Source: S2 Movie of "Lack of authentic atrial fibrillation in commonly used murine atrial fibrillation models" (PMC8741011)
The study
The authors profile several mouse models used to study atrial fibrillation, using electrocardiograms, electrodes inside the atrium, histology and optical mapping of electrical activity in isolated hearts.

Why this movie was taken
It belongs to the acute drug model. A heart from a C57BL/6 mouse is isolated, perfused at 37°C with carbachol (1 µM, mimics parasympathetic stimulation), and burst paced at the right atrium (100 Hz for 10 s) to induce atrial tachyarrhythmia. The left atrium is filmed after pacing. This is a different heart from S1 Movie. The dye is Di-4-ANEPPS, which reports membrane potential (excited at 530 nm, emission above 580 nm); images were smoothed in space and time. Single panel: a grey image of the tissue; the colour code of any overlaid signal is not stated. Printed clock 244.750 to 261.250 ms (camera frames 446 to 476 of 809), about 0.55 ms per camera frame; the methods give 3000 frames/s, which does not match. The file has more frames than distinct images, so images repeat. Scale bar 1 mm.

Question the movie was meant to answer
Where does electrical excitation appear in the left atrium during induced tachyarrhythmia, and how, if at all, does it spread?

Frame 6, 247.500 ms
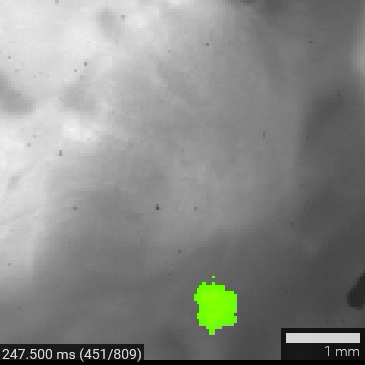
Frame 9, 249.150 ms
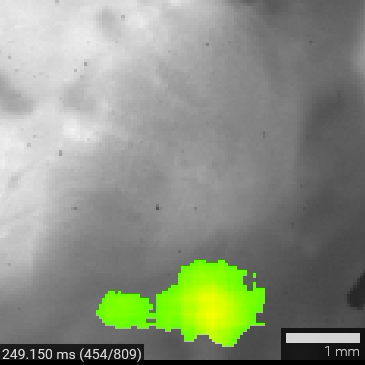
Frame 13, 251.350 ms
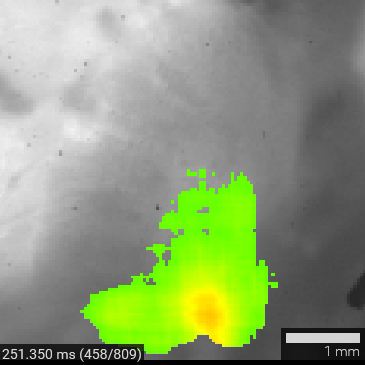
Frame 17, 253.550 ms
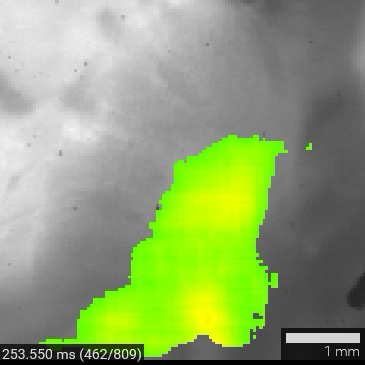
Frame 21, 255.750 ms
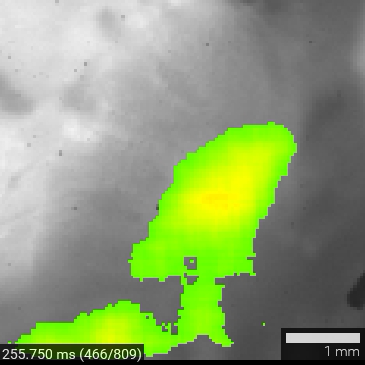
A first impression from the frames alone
The tachyarrhythmia repeatedly emerges from one small site, with the mapped muscle quiet between activations. Seen: a spot about 0.25 mm wide appears at 246.950 ms, surrounded by unmarked muscle, and all displayed activation has ended by 261.250 ms. My notes on the rest of the file record two more onsets within about 0.2 mm of this site, 36.9 and 38.0 ms apart, each after more than 20 ms without sustained displayed activity. Known: a re-entrant circuit lying wholly in view should keep some muscle active throughout the cycle. Inference: the left atrium here is probably driven from a focus, an endocardial breakthrough or the exit of a hidden circuit. A very fast rhythm could therefore be regular and locally sourced in this drug model. Three activations are too few to establish stability.

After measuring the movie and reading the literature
Fast atrial beats start at one edge zone
In a drug-treated mouse heart with a very fast atrial rhythm, all three filmed waves began in the same zone at the lower edge of the left atrium, roughly where the paper's map of a normal beat in another heart also begins, so this looks more like the chamber's usual entrance than proof of a local source.

What drives this rhythm cannot be tested here. There is no sinus recording of this heart, no view of the right atrium, veins or endocardium, no raw trace, and only three beats.

What is seen is real. In 3 of 3 beats, excitation first appears below the lower margin of the left atrial lobe, at file frames 5, 72 and 141, with onset centres within about 0.15 mm. Between beats the overlay is blank for 41 and 42 frames, apart from a brief speck. Timing every pixel against its own peak keeps the earliest point in the same zone in all three beats at three levels, so its position is not made by the display threshold.

Three words in the first reader's title go too far. 'Small': tissue activating within one camera frame of the earliest covers 0.33 to 1.0 mm2, and the tiny first spot lies close to the brightest signal. 'One': a second early patch, 1.2-1.5 mm to the left, follows by 0.66-1.10 ms in 3 of 3 beats, although its lead over the tissue between is less than one frame. 'Quiet': the grey image carries no signal in the gaps, and the paper's own trace from a tachyarrhythmia never rests flat.

From the earliest point, 23 of 23 measurable directions activate later, 20 by at least one frame; the three exceptions are in beat 3. This fits a focus, a breakthrough or a circuit's exit. In S1, a second treated heart, 3 of 3 beats also start at one lower-margin zone, but that zone lies so close to the edge of the displayed signal that entry from outside is equally possible.

The paper tips the balance. In one heart mapped before and after induction, activation starts at the lower margin in both states, and the authors report similar observations in five of five hearts. A sinus beat comes from the right atrium, so this starting position does not require a left atrial source. I infer, at about 0.6, ordinary entry from a source outside the field. A focus or a hidden circuit remains possible.

The substance is already published: excitation like sinus rhythm, no reentry in view, and a source that one-chamber imaging could miss. What remains is minor: the S2 site and intervals, and a clock that implies about 27 Hz where the paper reports about 50 Hz; at the stated 3000 frames per second it would be about 44 Hz. The movie cannot settle which is right.

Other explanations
1. Local focus at the LA base or a vein sleeve: about 0.13. For: 3 of 3 beats start inside the overlay, 23 of 23 sampled directions later (20 by a full frame). Against: sinus rhythm in the Fig 1 heart has a similar entry; broad 0.33-1.0 mm2 early zone. Not tested by ablation or wider mapping.
2. Hidden circuit (in depth, or with weak tissue below threshold) exiting here: about 0.17. For: gaps are threshold-defined, and the paper's trace from a tachyarrhythmia oscillates almost continuously with small humps. Against: no bridging or rotating activity is displayed in 6 of 6 beats, a weak test because it is thresholded.
3. Onset position made by thresholding a bright spot: about 0.05. For: r about -0.65. Against: position holds at three local levels in 3 of 3 beats. It does explain the small size.
4. Entry from outside the overlay in the plane of the image: about 0.05 for S2 (3 of 3 earliest points interior), but fully open for S1.

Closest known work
PMC8741011 (opened; the source) is nearest: same preparation, same base-to-lobe pattern without reentry in view, off-field source discussed. Left as new: only the S2 coordinates and intervals, the clock conflict, and an unproven second early patch.
PMC11721304 (passages read): rat atria after ischaemia, burst pacing, endocardial mapping; 60% of right-atrial AF episodes triggered, about 40% with reentrant circuits. Same question; different species, insult and chamber.
PMC13314122 (passages read): mouse Bachmann's bundle carries right-to-left conduction and cutting it delays LA activation. Supports discrete entry routes; no carbachol arrhythmia.
PMC6692414 (passages read): carbachol abolished rat atrioventricular ring pacemaking; weighs against an automatic ring focus, in another species.

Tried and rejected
Threshold origin of the position: rejected (3 of 3 beats, 3 levels); threshold origin of the small size: accepted. Planar entry from the overlay edge: disfavoured in S2, not excluded in S1. My earlier claim that S1 does the same as S2 is narrowed: only the lower-margin onset repeats. My claim of a single source of outward spread is narrowed by the left patch and by 3 of 23 directions under one frame. Sub-threshold activity in the grey image: untestable. Copied beats: rejected, they differ in amplitude, extent and interval. Sinus controls S3 and S6: unusable for this site. Pixel pitch to settle frame rate: inconclusive.

